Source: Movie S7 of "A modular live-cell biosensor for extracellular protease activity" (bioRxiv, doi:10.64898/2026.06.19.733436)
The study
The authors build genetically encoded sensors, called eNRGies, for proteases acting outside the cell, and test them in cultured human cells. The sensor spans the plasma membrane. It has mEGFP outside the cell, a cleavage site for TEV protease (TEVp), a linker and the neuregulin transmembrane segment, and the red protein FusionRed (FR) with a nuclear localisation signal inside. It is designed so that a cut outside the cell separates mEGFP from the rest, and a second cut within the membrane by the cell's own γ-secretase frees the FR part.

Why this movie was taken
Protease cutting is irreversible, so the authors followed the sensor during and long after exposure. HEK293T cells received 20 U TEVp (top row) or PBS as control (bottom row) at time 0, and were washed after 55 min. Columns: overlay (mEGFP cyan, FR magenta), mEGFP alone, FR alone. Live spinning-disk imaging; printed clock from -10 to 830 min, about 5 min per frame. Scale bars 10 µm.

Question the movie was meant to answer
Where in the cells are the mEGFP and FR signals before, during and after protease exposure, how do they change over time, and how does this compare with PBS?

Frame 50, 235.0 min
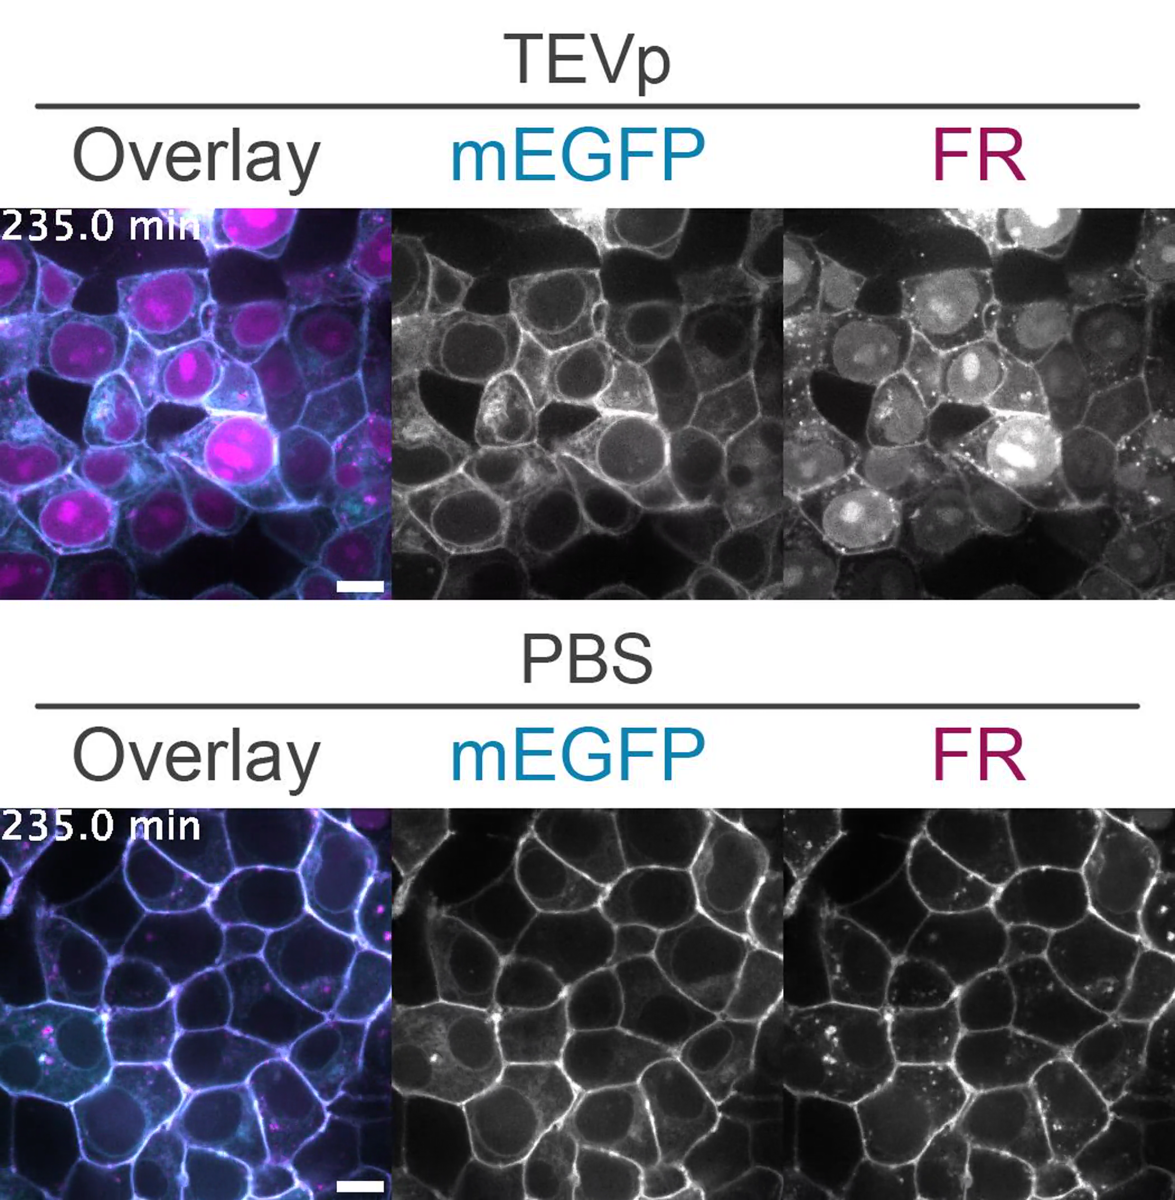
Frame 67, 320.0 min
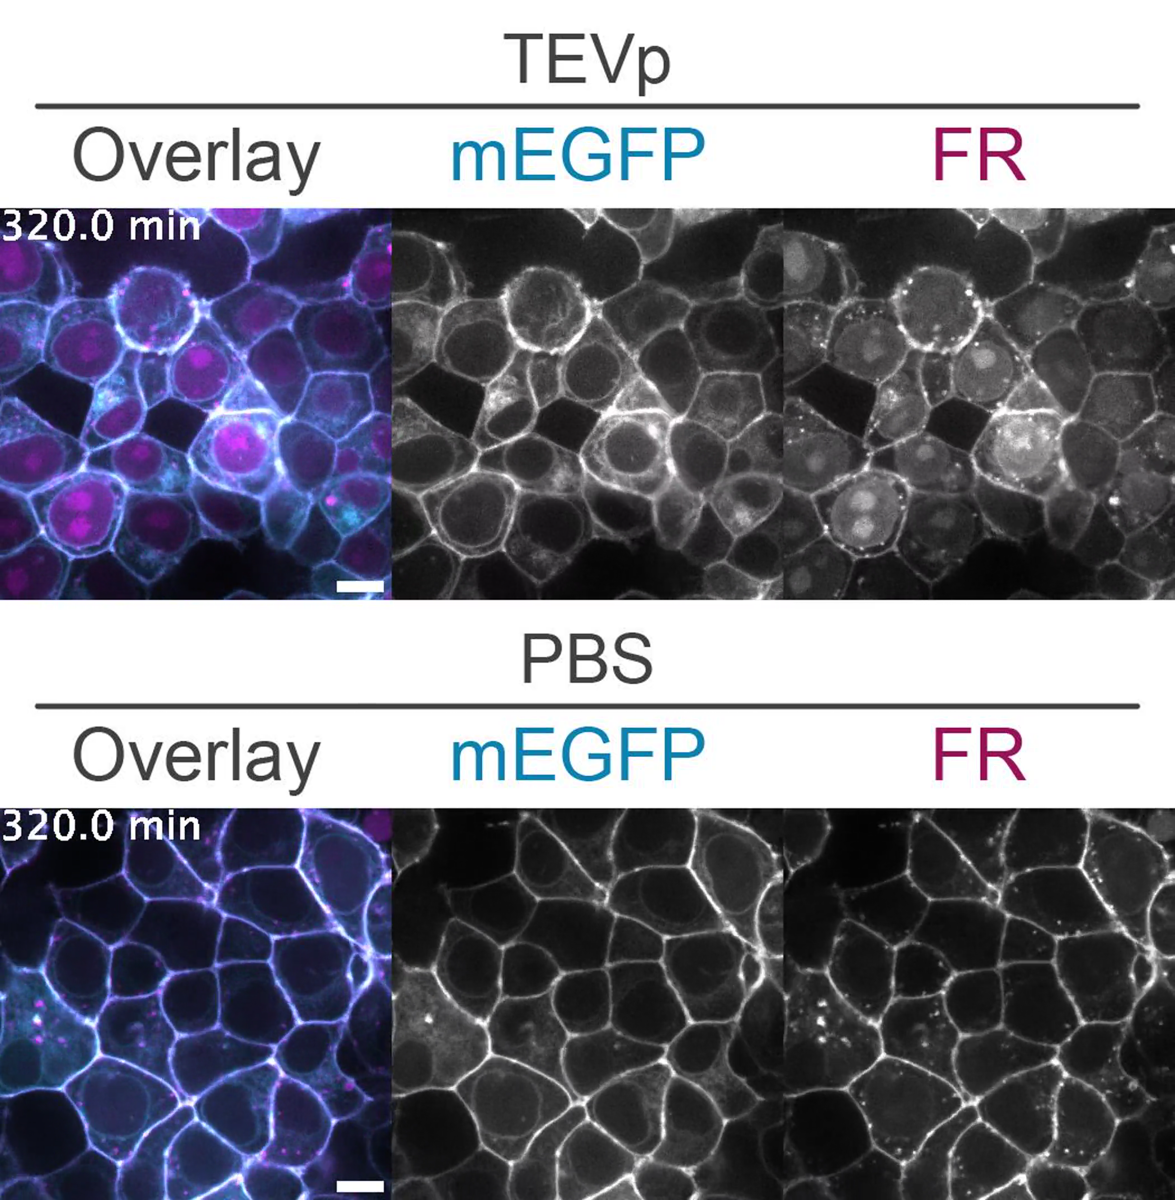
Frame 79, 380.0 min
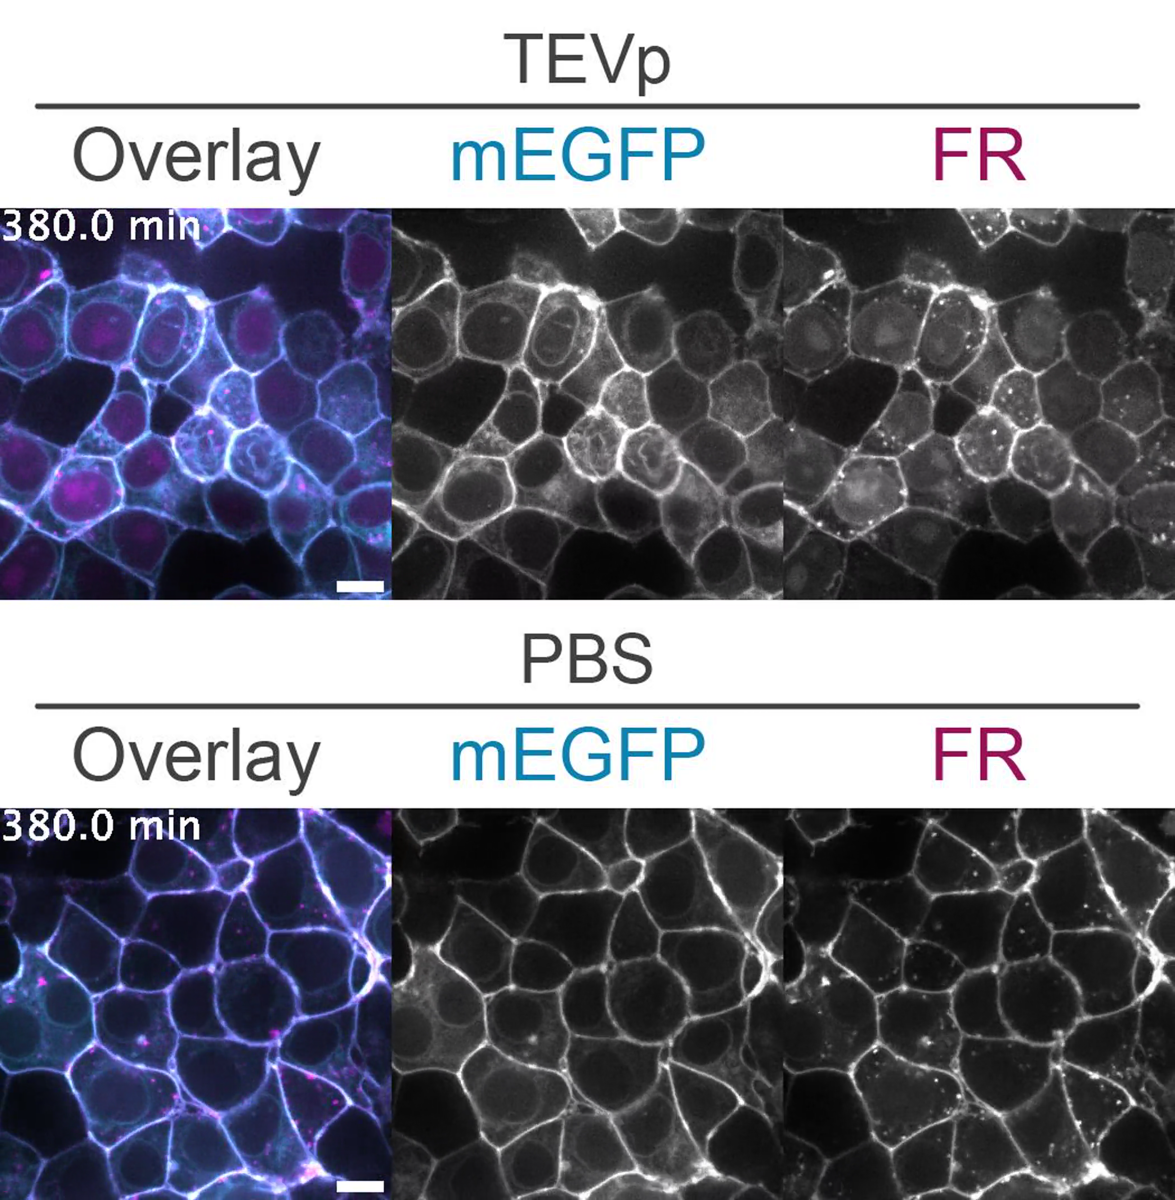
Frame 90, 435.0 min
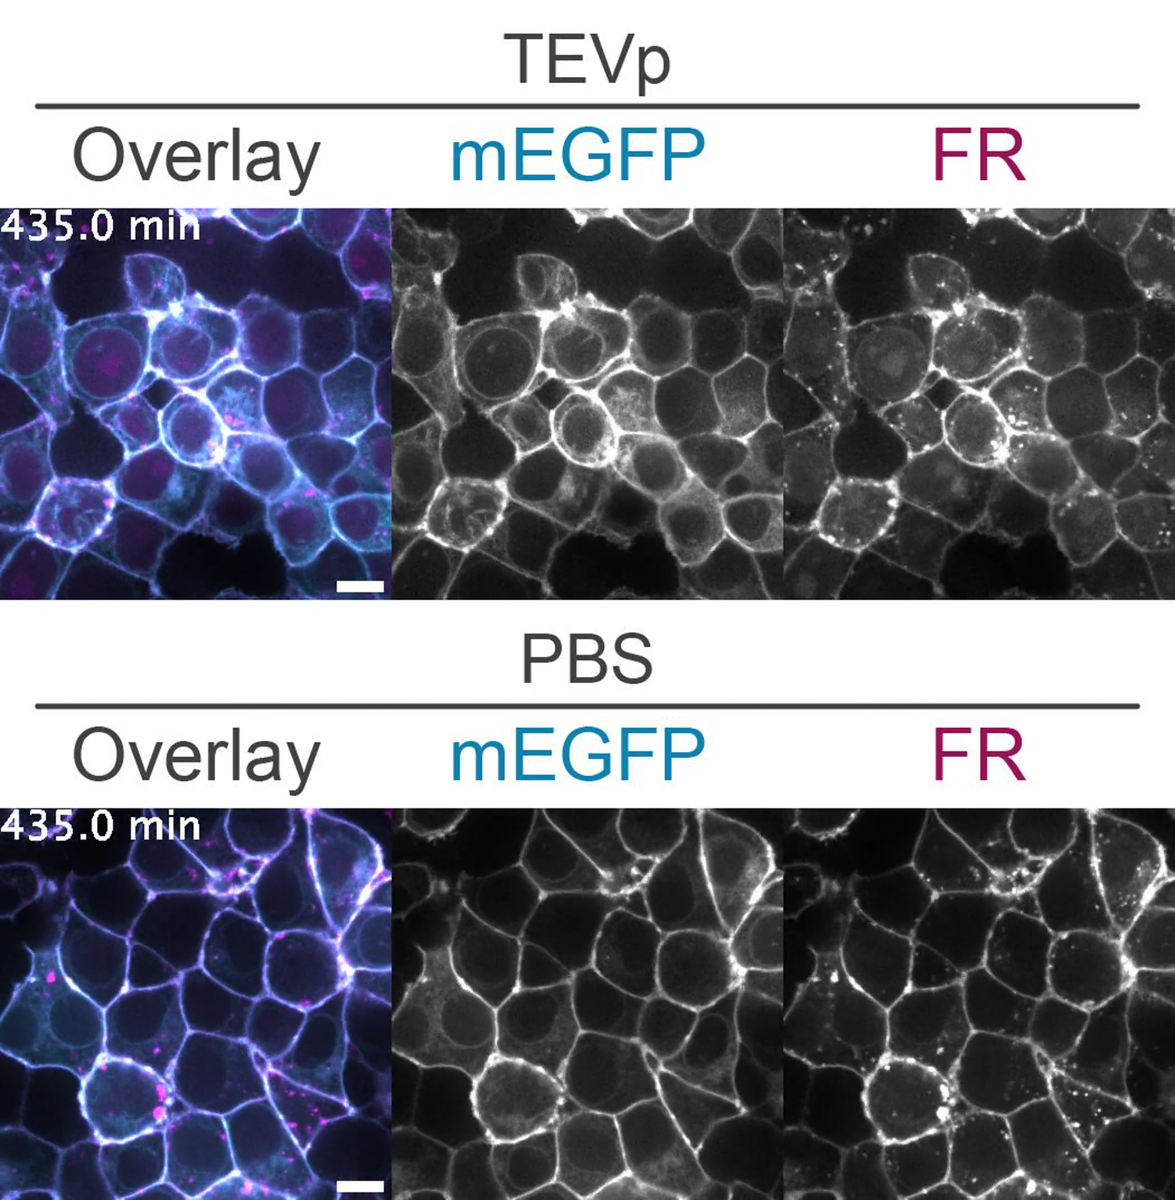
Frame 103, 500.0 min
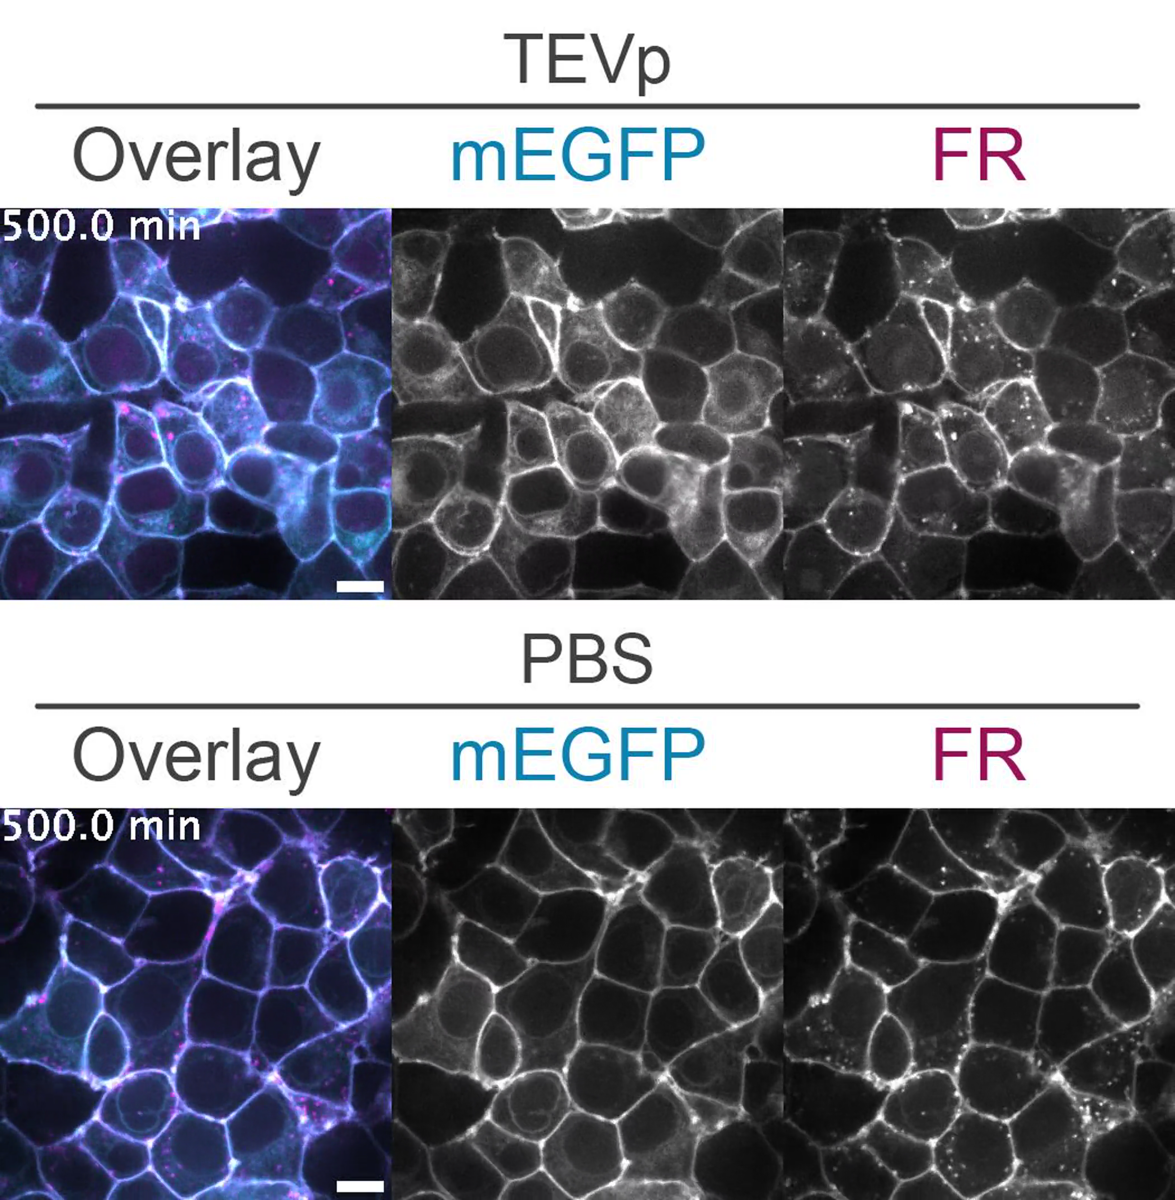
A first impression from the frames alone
Daughter nuclei fail to rebuild the mother's nuclear FR concentration, which sharing between two cells should not explain by itself. Seen: FR leaves the nucleus at mitotic entry, and reformed daughter nuclei outlined by mEGFP stay FR-poor for tens of minutes, about half the mother's level in one case according to the notes. Known: NLS cargo is normally re-imported after the envelope reforms, and daughter nuclei start smaller than the mother's. Inference: halving the FR content while also roughly halving nuclear volume would largely preserve concentration, so the drop suggests FR loss during mitosis, incomplete import, loss of nucleolar binding or different focus. Mitosis may therefore reset the record faster than simple dilution would.

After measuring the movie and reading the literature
Dividing cells lose nuclear sensor signal sooner
In four of four cell divisions measured after the protease pulse, the red protein spilled out of the nucleus and the daughter nuclei ended up dimmer than most undivided neighbours, but single-plane images cannot say whether protein was destroyed or only spread out and incompletely re-gathered.

Does division erase the nuclear record of protease cutting faster than sharing between two cells should? The deciding test, total FR in 3D, cannot be run on this movie. What can be tested is whether daughter nuclei lose more than undivided neighbours.

They do in most of the small sample. Four divisions gave five in-plane daughters. Over about 100 min daughters kept 0.67 (A), 0.46 and 0.43 (B), 0.41 (L) and 0.64 (C7) of the mother's nuclear FR. Undivided nuclei kept 0.60-0.94 in the first window (nine nuclei) and 0.73-0.86 in the second (five). So four of five daughters lie below every neighbour; A does not. After one correction for out-of-focus light all five do, but A ties with the lowest neighbour under a weaker correction.

The timing points to the division. In A nuclear FR fell from 105 to 77 while the envelope outline still looked whole, then spread through the round cell. Its daughter began at 62 and climbed to 72, so "FR-poor for tens of minutes" overstates that cell: import resumes but does not restore the mother's level. B's daughters did not refill, though much of their signal may be haze, and B was already fading before mitosis. Afterwards A's daughter and B1 decayed like undivided cells; B2 decayed faster.

The simplest cause is mixing of a nuclear protein into a larger volume, incomplete re-concentration, and changed focus in a rounding cell. This is inferred. Destruction of FR during mitosis is possible: in the 20 min after breakdown A and B fell to 0.79 and 0.78 while six neighbours kept 0.87-0.98 over A's window. L fell only to 0.88, within the neighbour range, and rounding gives the same sign. I put destruction at 12%.

Movie S13 shows that daughters can concentrate FR in their nuclei (2 of 2 divisions), but those cells make new fragment through ADAM17, so it tests import and not retention.

The paper shows this field in Fig. 2h and Fig. S5 and plots only population recovery. Its fitted half-lives have a plateau, so my first argument that the half-life alone explains A was wrong; S5b by eye gives about 0.8 over that window. Fig. 6 follows another sensor across mitosis and omits the frames around division. I found no analysis of inherited FR.

Dispersal of mobile nuclear proteins in mitosis is known (PMC2755469). What is left is modest: in four divisions of one field the sensor's nuclear signal stepped down more than in most neighbours, so single-cell recovery traces that span a division should not be read as decay alone.

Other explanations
1. Focus, rounding and haze as sole cause (about 20%). For: single plane; all mitotic cells round up; late FR/mEGFP in nuclei is 0.69-0.98, so the correction itself is uncertain and large in B. Against: mEGFP haze rises or stays similar, which would hide loss and not create it.
2. Extra destruction of FR when mitosis exposes it to cytosol (about 12%). For: in 20 min after breakdown raw FR fell to 0.79 (A, 75 to 59) and 0.78 (B, 91 to 71), while six undivided neighbours kept 0.87-0.98 (median about 0.94) over A's window; corrected, A 0.63 against 0.81-0.98. The paper suspects that the ICD without the extra NLS is rapidly degraded. Against: L fell less in 20 min (57 to 50, 0.88, within the neighbour range); rounding and incomplete mixing give the same sign; A's daughter rises afterwards; two of three daughters later decay normally.
3. Daughters cannot import FR (about 3%). Against: A's daughter refills; S13 daughters show nuclear FR with nucleolus-like spots. Slow import in B stays possible.
4. Nucleolar loss only: medians and 40th percentiles fall too.
5. Bleaching: undivided neighbours in the same frames fall less.

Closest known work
PMC2755469 (passages opened): GFP-Ran, nuclear in interphase, disperses through the cell in mitosis in live human cells. Same: dispersal of a mobile nuclear protein. Different: not a decaying NLS-tagged sensor fragment, no mother-to-daughter concentration.
PMC5023730 (passages opened): review of envelope and pore reassembly on mitotic exit. Same process; no inherited reporter measured.
PMC7289584, PMC10355831 (search openings only): envelope assembly; stepwise pore disassembly before breakdown, relevant to A's early fall.
Source preprint Fig. 6: same sensor family through mitosis, opposite direction because cleavage is ongoing.
Left as new: the comparison of 5 daughters with undivided neighbours after a finished protease pulse.

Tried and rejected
Automatic contour tracking jumped between envelope and plasma membrane and crashed on saving; replaced by hand ellipses on gridded views. Small-disc control traces were noisy from nucleoli. Haze factors 0.4-0.8 were scanned for the first window; only 0.55 was used for the second. S13 cannot control for loss because cleavage is ongoing. An earlier argument that the 149 min half-life alone explains A (0.61 against 0.67) was withdrawn because the fit has a plateau. Nine literature searches gave no direct match.

